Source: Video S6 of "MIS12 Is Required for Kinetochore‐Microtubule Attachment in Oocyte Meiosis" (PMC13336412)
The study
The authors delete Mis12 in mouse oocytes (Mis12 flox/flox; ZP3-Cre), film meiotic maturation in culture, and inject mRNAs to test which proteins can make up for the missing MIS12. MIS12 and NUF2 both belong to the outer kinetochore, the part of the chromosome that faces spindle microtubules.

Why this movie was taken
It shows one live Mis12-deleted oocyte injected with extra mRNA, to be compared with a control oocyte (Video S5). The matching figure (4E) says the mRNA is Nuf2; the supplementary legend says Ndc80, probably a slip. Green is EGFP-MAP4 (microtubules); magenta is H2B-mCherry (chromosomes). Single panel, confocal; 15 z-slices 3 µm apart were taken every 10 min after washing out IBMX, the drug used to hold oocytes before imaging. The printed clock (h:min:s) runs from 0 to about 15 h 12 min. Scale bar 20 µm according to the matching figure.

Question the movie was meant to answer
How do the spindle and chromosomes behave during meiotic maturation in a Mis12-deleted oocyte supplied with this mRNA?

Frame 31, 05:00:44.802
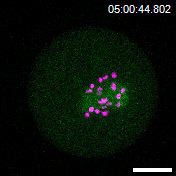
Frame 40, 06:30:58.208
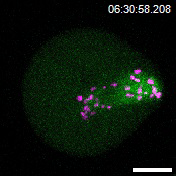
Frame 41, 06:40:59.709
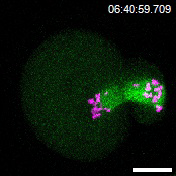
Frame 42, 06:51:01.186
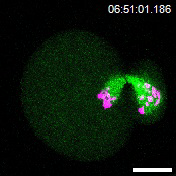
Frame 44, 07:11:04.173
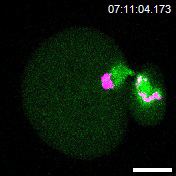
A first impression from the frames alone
Spindle elongation runs straight into an early anaphase I without any metaphase plate. Seen: the EGFP-MAP4 mass lengthens from about 4:40, chromosomes become strewn over more than 30 µm by 6:00, H2B-mCherry bodies become smaller and more numerous by 6:20, and a furrow is cutting by 6:40. That is about 5.5 h after probable envelope breakdown and more than four hours before the control (Video S5). Established: unattached kinetochores should sustain checkpoint signalling, and MIS12 contributes to the platform that carries NDC80 and checkpoint proteins. Inference: checkpoint output is weak and the extra mRNA does not restore it. Alternatively, sliding forces stretch the array before APC/C acts, so elongation and cohesin loss may have separate triggers.

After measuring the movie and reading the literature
Egg without MIS12 divides early, chromosomes still scattered
A mouse egg lacking the kinetochore protein MIS12, given extra Nuf2 mRNA, stretches its spindle and divides about four and a half hours sooner than a control egg without ever lining up its chromosomes; the source paper already reports this behaviour for MIS12-lacking eggs and explains it by a failed checkpoint.

What could not be tested comes first. No movie reports securin, cyclin B or cohesin, and no figure image would open. The cause of the early division therefore rests on the authors' text and legends, and the effect of Nuf2 mRNA on timing rests on one cell.

In a normal mouse oocyte, paired homologous chromosomes (bivalents) gather at the spindle equator for hours before separating. The oocyte in Video S6 lacks MIS12, a kinetochore protein, and received mRNA, Nuf2 according to the text. It never forms that plate, yet divides early.

The observation holds. Until about 4.5 h the microtubule mass is about 24 µm long, with 15-19 scattered bodies around it. It reaches 37 µm by 6:01, with chromosomes spread over 34 µm. At 6:21 the bodies jump from about 16 to 26 in one 10-minute frame: the bivalents split. A furrow is cutting at 6:41. Control S5 forms a plate with one or two stragglers and splits at 10:52. Envelope breakdown is nearly simultaneous.

Across movies, 4 of 4 Mis12-deleted cells split before 2 of 2 controls. Three of the four had no plate; the fourth, given Ndc80, had a partial one.

The interpretation, a weak checkpoint, is supported by the paper. The authors report polar bodies at least 2-3 h early, mostly one-sided attachments, reduced MAD2, BubR1 and BUB3, loss of KNL1, and more divisions in nocodazole. These go against the first reader's own refuting conditions. That NUF2 fails to restore alignment is reported (n = 12); its effect on timing is not in the text I read.

The order of events is the one thing the text leaves out. My first control spindle lengths were biased low, so I measured again without the chromosome mask. Before the split, the spindle lengthens from about 26 to 37 µm in S6, 28 to 34 in S2 and 27 to 35 in S4. It barely changes in S3 (26 to 26) or control S1 (27 to 27), and control S5 gains about 3 µm. So stretch before separation occurs in 3 of 4 deleted cells and is not required for separation. Separate triggers remain possible and untested; a long metaphase spindle is already published.

Spc24 knockdown is the nearest opened work outside the source: early division with faulty attachments and lost MAD2. Ndc80 deletion also allows anaphase despite faulty attachments. Bub3 knockdown did not advance the polar body, so the link is not universal. The finding is real and already in the source paper; hence the low score.

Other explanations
1. Elongation and cohesin loss have separate triggers (about 50%; compatible with checkpoint failure). For: in S6 the spindle lengthens for about 1.5 h while the body count stays level; S2 and S4 also lengthen first; S3 splits from an unstretched spindle. Against: only 3 of 4 stretch, control S5 lengthens slightly too, and slow early APC/C activity could drive both. The deciding test (APC/C inhibition with a securin or REC8 readout) cannot be run.
2. Normal timing variation (under 5%). Against: the paper's n = 138 and 152.
3. Faster meiotic resumption (under 5%). Against: breakdown at about 0:50-1:00 in both S6 and S5; GVBD rate and CDK1 activity reported normal (Fig S6).
4. Caused by the injected Nuf2 (about 5% as main cause). Against: S2 and S3 without rescue mRNA divide early too. For an added effect: S6 is the earliest of four, but 1 cell cannot decide.
5. Plate hidden by viewing angle (about 2%). Against: chromosomes are strewn along the visible axis; the same measure finds plates in 2 of 2 controls.
6. Bleaching, saturation or scaling (under 2%). Positions and counts change, not only brightness.

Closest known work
Nearest: PMC13336412 (source; opened). Same genotype, movie, phenotype and checkpoint explanation. Left as new: only the order of stretch and split (3 of 4 cells) and the timing of one Nuf2 cell.

PMC5342138 (Spc24 knockdown, mouse oocytes; opened, passages): poor attachment, misalignment, MAD2 lost, polar body at about 9 h against 11 h. Differs in protein; Bub3 retained.

PMC7253481 (Ndc80-deleted mouse oocytes; opened, passages): attachment defects and anaphase with securin loss, consistent with checkpoint defects. Differs: no stable bipolar spindle in meiosis I (0 of 58).

PMC12214816 (MPS1 inhibition or MAD2 Trim-Away; opened, passages): checkpoint loss hastens anaphase I.

PMC2765619 (Bub3 knockdown; opened, passages): nocodazole escape and misalignment, but polar body timing not advanced, so checkpoint loss does not always hasten division.

PMC7341875 (Nampt depletion; abstract only): longer oocyte spindles by another route.

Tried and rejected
- Repeated or spliced frames: none.
- Plate missed by the measure: no, it finds plates in S1 and S5.
- My first control spindle lengths (20-23 µm) were too short because the mask followed the chromosomes; re-measured in a check. The contrast is smaller than first measured but holds for S6, S2 and S4.
- Stretch always precedes the split: rejected, S3 does not.
- Stretch strictly absent in controls: rejected, S5 lengthens by 3-4 µm; S1 does not.
- Pause in elongation just before the split in S6: three frames only, measures disagree, not claimed.
- MAP4 brightening at f40-42: controls brighten at anaphase too.
- S4 (+Ndc80) shows a partial plate at f38-42, which goes against "no alignment" in every deleted cell; one cell against the paper's n = 12, noted only.

